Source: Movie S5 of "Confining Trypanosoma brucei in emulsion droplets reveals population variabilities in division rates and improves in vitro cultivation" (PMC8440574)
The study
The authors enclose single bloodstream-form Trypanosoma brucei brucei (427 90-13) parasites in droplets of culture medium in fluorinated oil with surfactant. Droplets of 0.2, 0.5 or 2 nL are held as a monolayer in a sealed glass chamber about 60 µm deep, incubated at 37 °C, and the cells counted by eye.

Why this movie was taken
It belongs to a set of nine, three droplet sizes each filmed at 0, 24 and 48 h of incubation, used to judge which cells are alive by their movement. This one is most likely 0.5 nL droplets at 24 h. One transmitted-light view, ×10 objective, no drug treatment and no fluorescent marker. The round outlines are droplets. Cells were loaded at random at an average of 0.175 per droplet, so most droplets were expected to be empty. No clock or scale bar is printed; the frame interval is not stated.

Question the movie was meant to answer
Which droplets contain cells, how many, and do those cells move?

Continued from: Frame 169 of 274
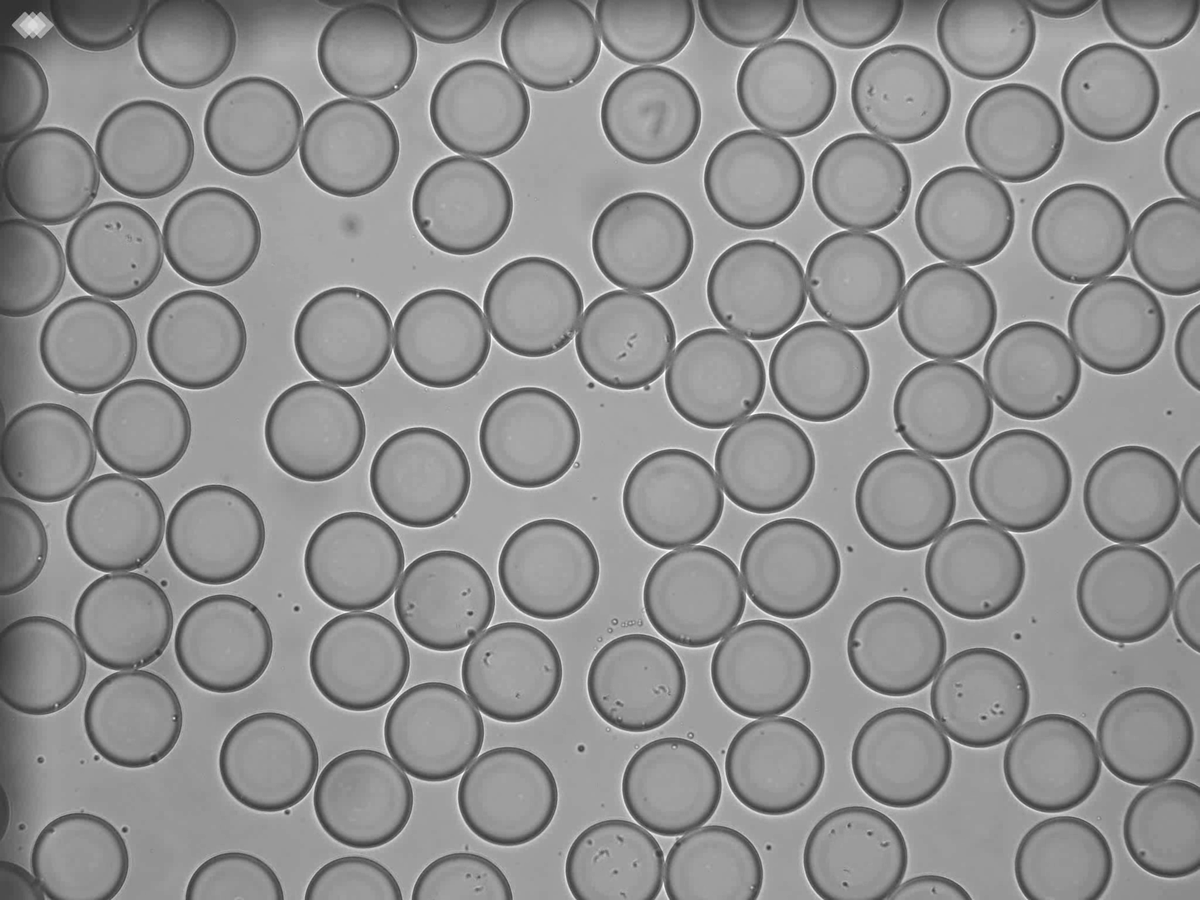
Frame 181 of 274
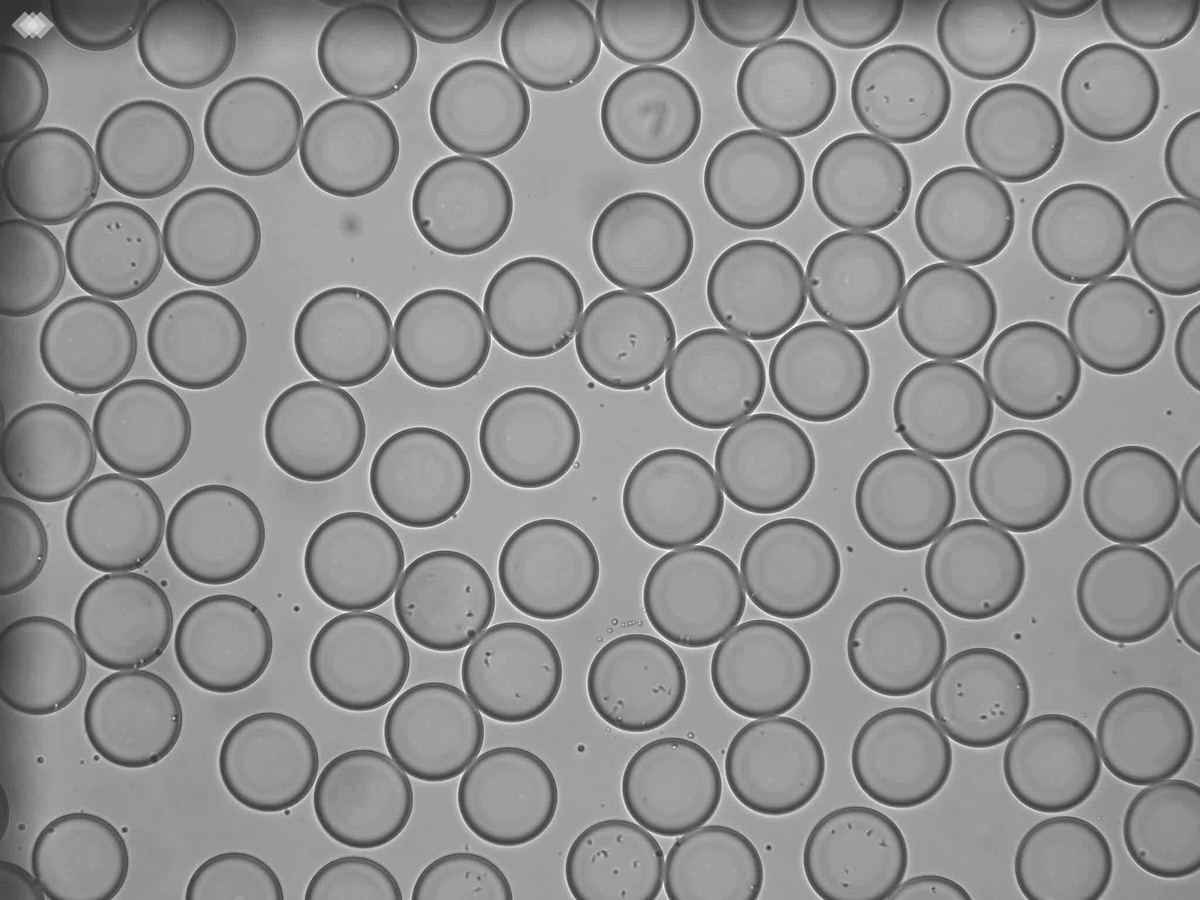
The trypanosomes are still turning over without going far, and cells at opposite sides of one droplet show how local that motion is. In the droplet just above and left of the one left of the lower centre, the bodies near one side change from a faint, angled shape to two compact ones, while those opposite pivot and shift slightly. Neither group crosses over, so each flagellum seems to stir only its own neighbourhood. In other work, about a quarter of bloodstream forms swam persistently in culture medium against nearly 90% in blood (PMC3499580), so plain medium may partly explain the poor headway. Another study, however, saw most cells in infected blood stay near their starting point, oscillating back and forth (PMC6002391), so staying local need not mean poor health.

In the droplet below it, one group opens from a hooked shape into two aligned parts, again beating in place, though overlap or a late-dividing pair could look the same.

Cells in the left-edge and central droplets also rearrange. Rim specks stay fixed, and no division is evident.

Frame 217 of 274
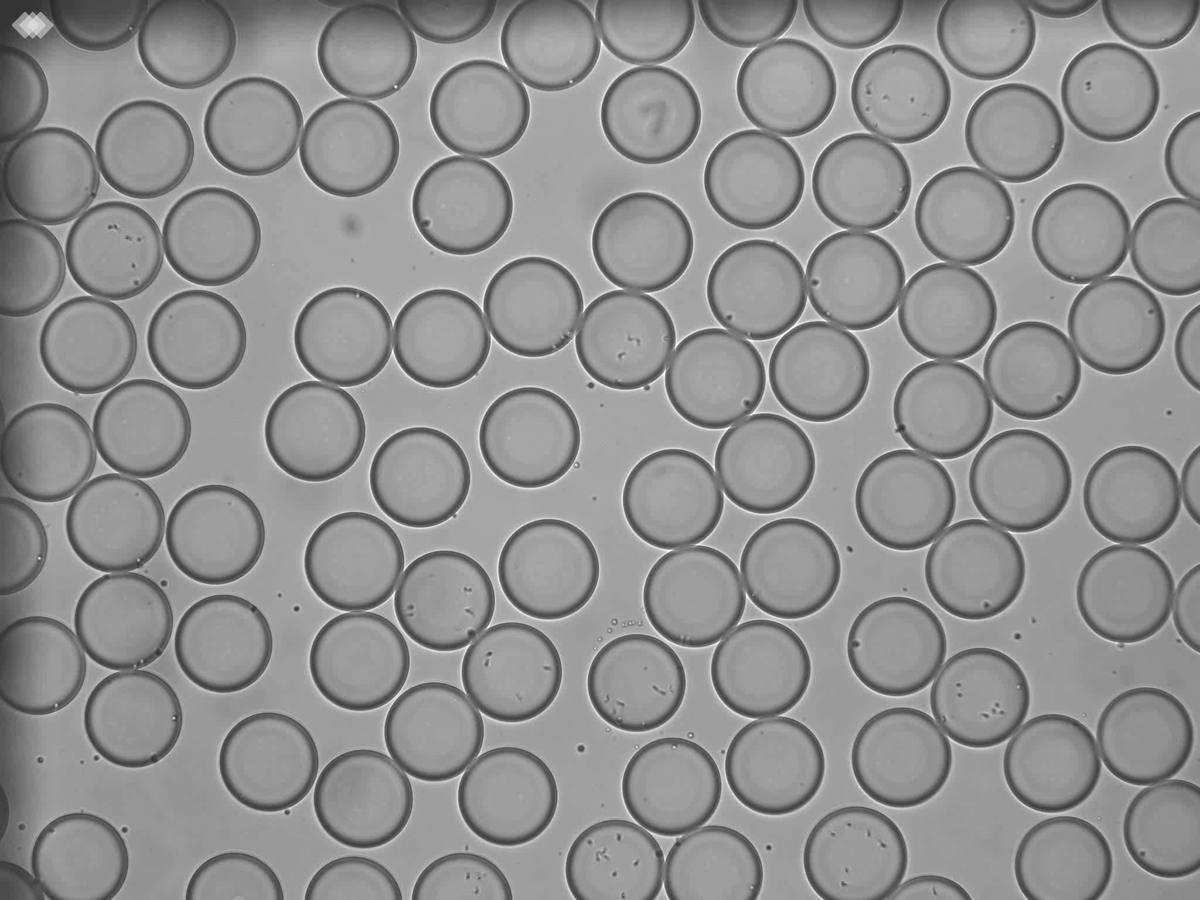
The trypanosomes keep beating and turning within small neighbourhoods. In the well-populated droplet at lower right, the parasites form two groups on opposite sides. Pairs swing and change spacing within each group, but the groups do not mix. Frequent tumbling or incompletely separated daughters could explain this, as in the central droplet, where the cells again change angle without dispersing.

In the lower-centre droplet, short bodies near one side give way to a longer, slanting outline, probably because cells have turned side-on or lined up; growth would be far too slow if this interval lasts only seconds. The left-edge group also rearranges.

The sparse upper-right droplet's body again shows two lobes, from about frame 192. It has now gone from two lobes to one and back twice, roughly every 100 frames. Such regular opening and closing fits an elongated cell rolling about itself, or a pair of overlapping or late-dividing daughters still joined and turning together; it does not mark a completed division.

Rim specks stay fixed, and cell numbers show no clear change.

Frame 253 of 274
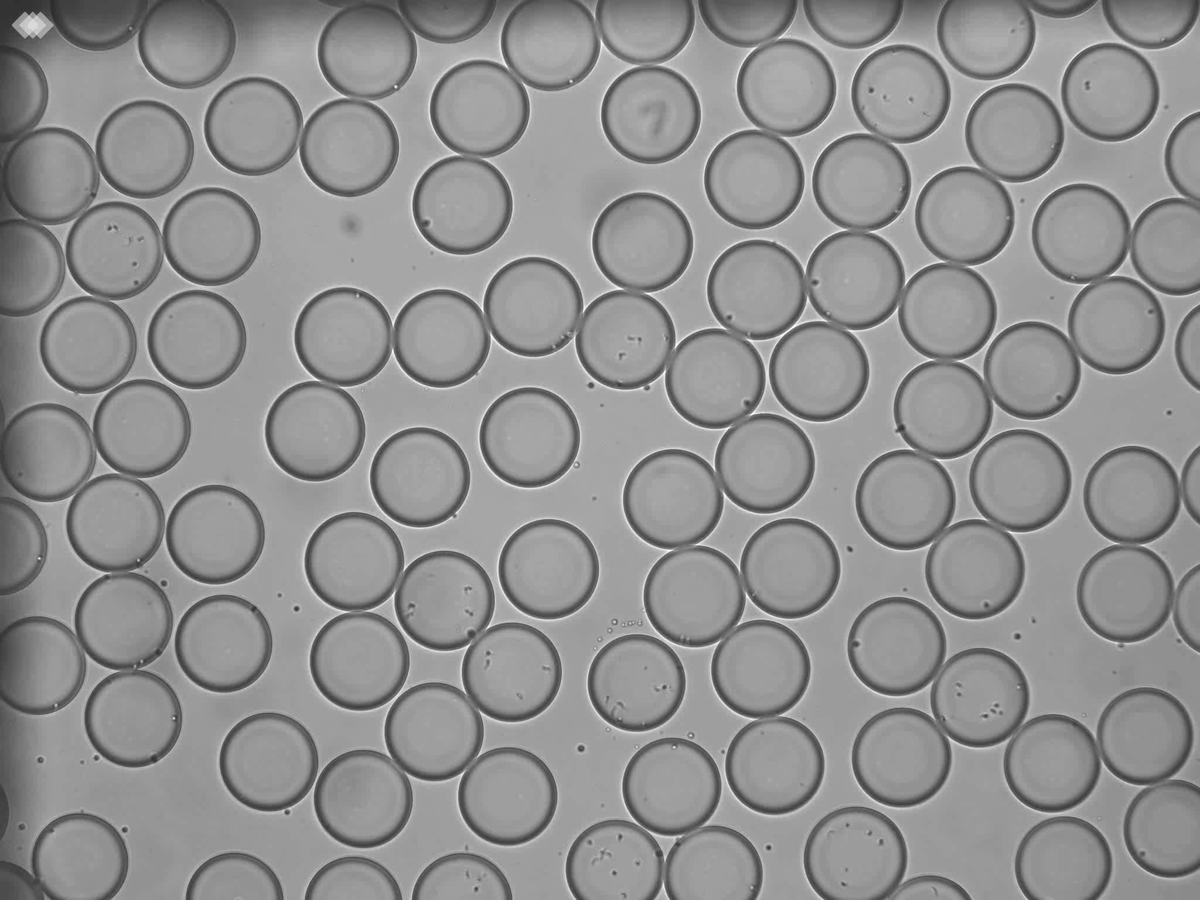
The trypanosomes go on beating within small neighbourhoods, and the left-edge droplet shows how much a cell's appearance can change while the group stays the same. Its two uppermost cells stay paired and swing about each other; of the two beside them, one spreads from a compact spot into a faint, irregular outline. The lone cell farther down fades midway, then darkens again almost in place, above a dark rim speck that never moves. The number of bodies is unchanged, so no cell has arrived or divided. The fading is probably the cell tilting or rising and sinking slightly, since a ×10 objective probably does not render the chamber's full depth sharply. Cells lying well out of focus could be missed in the same way, so single-frame counts are minimum estimates.

In the droplet left of the lower centre, the opposite groups still pivot without mixing, and the upper pair in the central droplet swings from a slant to lie nearly end to end across the droplet. The sparse upper-right body keeps its two lobes. Rim specks elsewhere remain fixed.

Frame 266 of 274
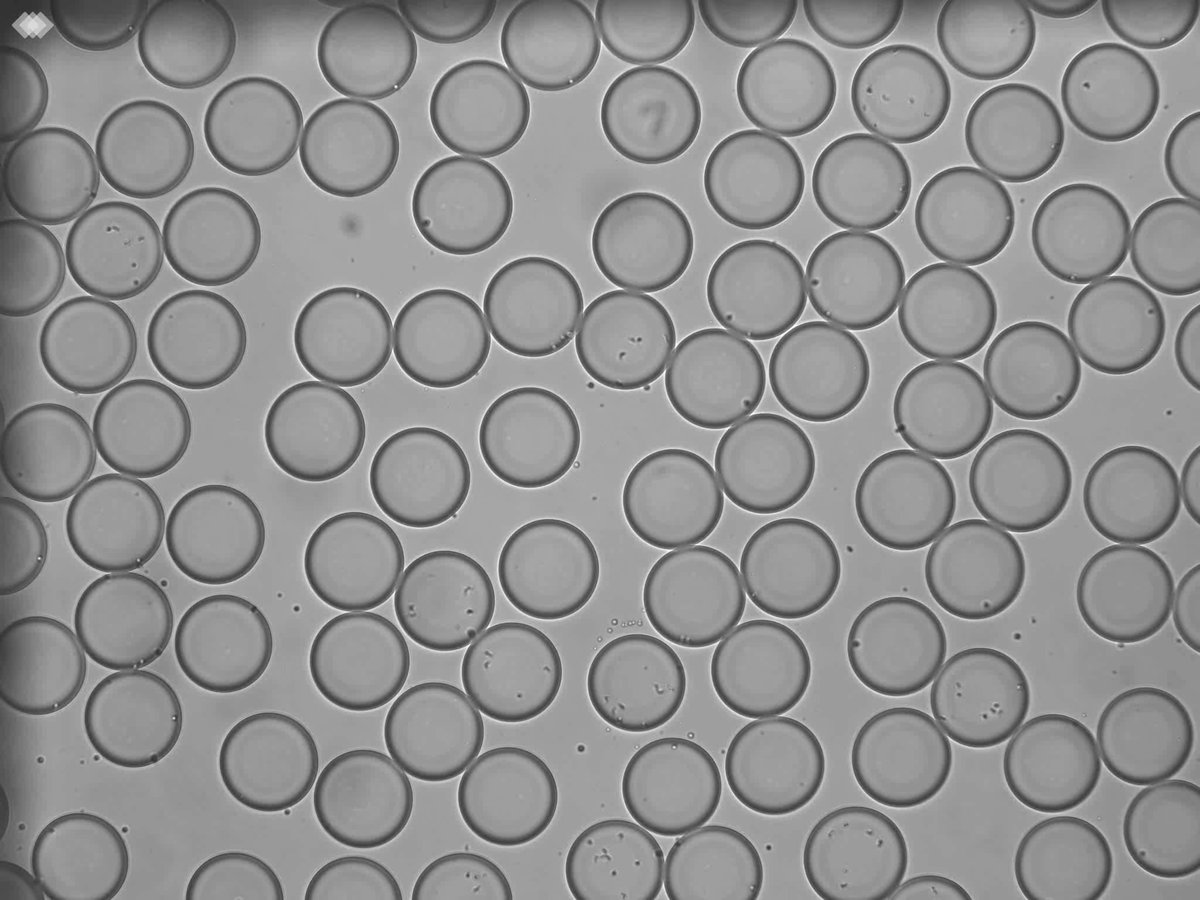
The trypanosomes are reorienting in depth as well as in the plane of view. In the droplet left of the lower centre, the lone lower body starts as a faint slanted outline and becomes a small, dark spot in almost the same place. In its neighbour above and to the left, the lower of the bodies near one side contracts similarly. The likeliest cause is flagellar beating that tips a long cell end-on, since a chamber about 60 µm deep has room for a body roughly 20 µm long to stand upright. Rounding of a failing cell would also look compact, but the shape would have to persist, and similar bodies have lengthened again earlier in the movie.

In the lower-centre droplet, the cells at one side line up into a slanting shape, then bend into a cup, while a faint speck nearer the middle stays exactly where it has been all along and is probably debris. The sparse upper-right body is compact again from about frame 254, so no completed division shows.

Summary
Each occupied droplet is a closed culture in which bloodstream-form *T. brucei*, probably descendants of one or a few founders, share a small pool of medium. Each parasite drives itself with an attached flagellum, whose dynein motors use ATP known from other work to come almost entirely from glycolysis. Frame intervals are unknown, so times are frame numbers.

At frame 1, about twelve of roughly 90 droplets held cells, most about four to eight. The cells changed shape and angle continuously through the movie while droplets and oil specks stayed put. They hardly travelled: isolated bodies that could be followed stayed within about 6% of a droplet diameter of their usual place. The central cells aligned in a slanting file around frames 97–113, 127–133 and 151–169 and were looser between and after. The sparse upper-right body alternated between two lobes and one about every 100 frames (two at 1–28, 91–148 and 192–253). I saw no completed division, no new cell appearing, no escape between droplets and no general loss of movement.

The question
The movie answers most of it. Which droplets contain obvious cells is clear from frame 1: about twelve, two of them cut by the edge of the field, close to the loading prediction of about 16%. Counts are minimum estimates: one or two in the sparse upper-right droplet, about five in the central one and about seven in the fullest, with overlap, focus and joined daughters all blurring them. The clearly visible cells followed in these droplets move, including those left of the lower centre that barely travel; their outlines change several times more than those of fixed specks. I cannot certify every faint body as alive. Fixed rim specks are probably debris: several sit in the same places in two companion films of the same field.

Those films help place this one in time. In one, apparently 0 h, the same droplets hold mostly one or two moving cells. In the other, most bodies are paler and only about four move clearly, so it is probably 48 h. This movie then fits 24 h, though no film carries a label.

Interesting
1. Cells beat without dispersing. The central cluster repeatedly aligned without spreading, and opposite groups did not mix. Late-joined daughters, frequent tumbling or loose attachment to the interface could explain this. In other work a quarter of cells in culture medium swim persistently (PMC3499580), so tumbling alone may not suffice unless the movie is short. I am confident of the confinement, not its cause. High-speed, higher-magnification imaging with a known frame rate, DNA and flagellar labels, and thicker medium would separate these.

2. Droplets differ greatly in cell number. The sparse droplet holds one or two cells, others up to about seven. The apparent 0 h film shows a founder already in the sparse droplet, so late or failed division, or loss of daughters, is more likely than late seeding. Going from one or two to about four to seven in 24 h is about two doublings, slower than the 6.8 h doubling time of flask cultures (PMC2781010). Confidence is moderate, because the film times are inferred. Following labelled droplets with focal stacks would test it.

3. Cells still beat when crowded. If droplets are 0.5 nL, seven cells equal about 1.4 × 10⁷ per mL, above usual flask limits. The companion film with few moving cells suggests that this state does not last. Fuel exhaustion, waste build-up or lack of oxygen could end it; beating itself does not report oxygen, since lowering it left motility unchanged in other work (PMC3499580). The motility is certain; the density and explanation are tentative. Glucose and oxygen sensors, low-oxygen oil, and stumpy-form and cell-cycle markers would test this, remembering that this laboratory line may respond poorly to density.

